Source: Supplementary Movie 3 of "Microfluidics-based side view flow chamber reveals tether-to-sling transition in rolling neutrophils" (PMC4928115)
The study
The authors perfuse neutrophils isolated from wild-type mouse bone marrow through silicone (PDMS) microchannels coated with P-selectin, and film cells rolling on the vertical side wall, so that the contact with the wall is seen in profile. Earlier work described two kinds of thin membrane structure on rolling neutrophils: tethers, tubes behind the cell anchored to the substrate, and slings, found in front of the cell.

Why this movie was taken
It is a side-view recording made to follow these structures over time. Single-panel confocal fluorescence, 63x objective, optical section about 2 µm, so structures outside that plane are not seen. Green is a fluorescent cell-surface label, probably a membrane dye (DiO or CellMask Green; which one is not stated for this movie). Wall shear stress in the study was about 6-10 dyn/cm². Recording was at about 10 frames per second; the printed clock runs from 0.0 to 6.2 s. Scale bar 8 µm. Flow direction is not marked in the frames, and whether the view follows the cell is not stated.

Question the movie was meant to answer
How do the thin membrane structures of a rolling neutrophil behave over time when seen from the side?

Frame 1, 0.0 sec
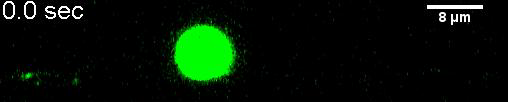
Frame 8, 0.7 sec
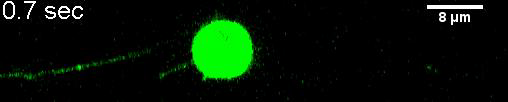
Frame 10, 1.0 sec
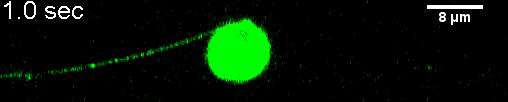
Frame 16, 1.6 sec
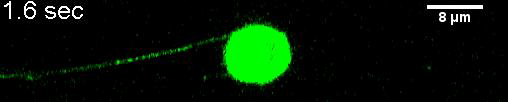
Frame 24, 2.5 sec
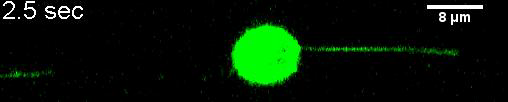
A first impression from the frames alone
The long tether may be wound over the rolling cell, so that its true root is already near the front when it breaks. Seen: the tether's visible junction stays at the upper rear while the body turns about 40°. The surface bump moves to the upper front, and at 1.7 s the sling emerges close to where a further 10-20° turn would carry that bump. The notes found both facts awkward: a root that does not rotate, and a sling root too far forward. Inference: the tether drapes over the top or side, hidden by the saturated body. The visible junction would then be only the point where the tube leaves the surface, while rolling carries the real root forward. Breakage would simply let the thread stream from a root already facing downstream. Winding would also help explain why the bead on the tether gains on the cell. One difficulty is that a draped length would add several µm to the lost tether of about 25 µm, so a first sling length of about 21 µm would require stronger recoil.

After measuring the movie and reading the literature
Tether root may roll forward before release
In one filmed white blood cell, the cell turned while its long rear tether seemed to stay put, and when the tether let go a thread streamed forward from a spot that had been turning with the cell, suggesting its true root had already been carried forward.

The test that would settle this, an unsaturated volume of the cell surface, cannot be made from this file. Only 1 of 1 tether-to-sling event was measurable, and 0 of 3 other movies can repeat it.

A rolling neutrophil trails thin tethers; when one lets go it may reappear in front as a sling. Here the long tether meets the outline at 145-148°, the upper rear, in all seven frames before release. Meanwhile the body turns. A surface bump moves from 72° to 36° by two methods, with a dim interior patch moving alongside. One frame later the tether is gone and a sling leaves the front at 16°, above that patch, and stays with it for 12 frames while a cone grows at its base. That much is seen.

The inference is that the bump marks the tether's true neck, carried forward by rolling while the tether still held. It explains why the sling starts so far forward without a 10 µm jump of the neck in one frame. The sling also holds more dye than the visible tether that was lost, by 17-34% depending on the tether frame used. A second tether kept nearly constant dye while stretching from 45 to 58 px, which supports the photometry.

Several results go the other way. The bump's course predicts 30°, not 16°. A bead on the tether gains on the junction by 1.8±0.35 px per frame overall, but all of this happens in frames 10-13; it then stops although the body turns another 18°. So steady winding is not supported. Sling dye varies by about 18%. No ridge is seen on the outline between junction and bump. A tube over the top in the image plane is excluded, because the tether enters well below the tangent line; only a flank route remains, and its 2.7 µm offset sits poorly with a 2 µm section. The second tether also shows a lagging junction, but no sling and no sign of dye passing beyond the junction.

A sliding neck or a different tether remain possible. I put a forward neck at 62% and the full covered-tube reading at 46-48%.

The paper shows this event in Fig 4A, says hidden necks shorten measured tethers, and says sling necks turn with the cell. A review says detached tethers rotate with the cell. What is left as new is turning of the neck before release, for this one tether. Key earlier sling papers could not be opened, so the search is incomplete.

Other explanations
1. Neck at the visible junction, slipping over the turning body, then moving to the front after release. For: explains the fixed junction without a hidden tube; membrane tubes can slide on weakly anchored membrane (general knowledge). Against: needs about 130° (10 µm) in one frame, then immediate fixing to the body. 14%.
2. Sling from another tether out of plane. For: cells carry 4-10 tethers, the section is thin, and a separate tether would explain dye excess and angle mismatch. Against: appears in the frame the long tether vanishes, with similar length. 12%.
3. Neck stays at the rear and the freed thread lies over the cell, leaving at the front. For: equally hidden. Against: front corner sharpens from 35 to 45° of turning between frames 17 and 28, so the pull acts there. 8%.
4. Bump unrelated to the neck, near the sling root by chance. For: 14° mismatch; other corners occur, for example one at 336° in frame 17. Against: shared patch. Overlaps with 1-3.
5. Static neck off the equator, hidden by the cell (the paper's own point). For: needs nothing new and fits the constant junction. Against: a body-fixed neck must turn when the body turns 36°.
6. Bead gain from bead sliding or position error. For: one bead, gain confined to frames 10-13. Not excluded.

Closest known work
PMC4928115 (opened) is nearest: same event in Fig 4A, hidden necks, sling neck turning with the cell. New here: the junction stays fixed while the body turns 36° before breakage, and the sling root appears near the feature that turned.
PMC8230032 (opened, passages): review; long detached tethers do not retract quickly but rotate with the rotating cell and give slings. Same: rotation makes slings. Differs: rotation after detachment.
PMC8280113 (opened, passages): KG1a cells on E-selectin; detached tether becomes a sling in several hundred ms. No root rotation before release in those passages.
PMC5349612 (opened, passages): rotation tracking of HL-60 cells; slings catapult ahead; no tether root tracking there.
PMC3433404 and PMC3601566 (Sundd, slings) and PMC7721910 could not be opened. Slings wrapping round cells is a lead from memory, untested, so the search is incomplete.

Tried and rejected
- Surface ridge between junction and bump: modest excess in frame 10 only, not in frames 11-16; counts against a visible drape.
- Over-the-top drape: rejected by tangency.
- Steady winding: not supported, bead gain stops after frame 13.
- Ridge fits for frames 4-9 (wrong tether) and frame 16 photometry in a check (mistraced) discarded.
- Black-level clipping as cause of the dye excess: a constant offset would have to exceed about 500 units per px of tether to equalise the totals, more than the signal (arithmetic on); a nonlinear display is not excluded.
- Second tether as a repeat: body protrusion 228→196°, junction 181→168°; but dye stayed on the visible part as it stretched, and after release a short strand hangs from about 180° at the rear while a corner appears near 128°. No forward sling, so not counted.
- Movie 2 ridges at the upper rear could be perspective. No bead followed onto the sling. Frame 28→29 rotation could not be registered.

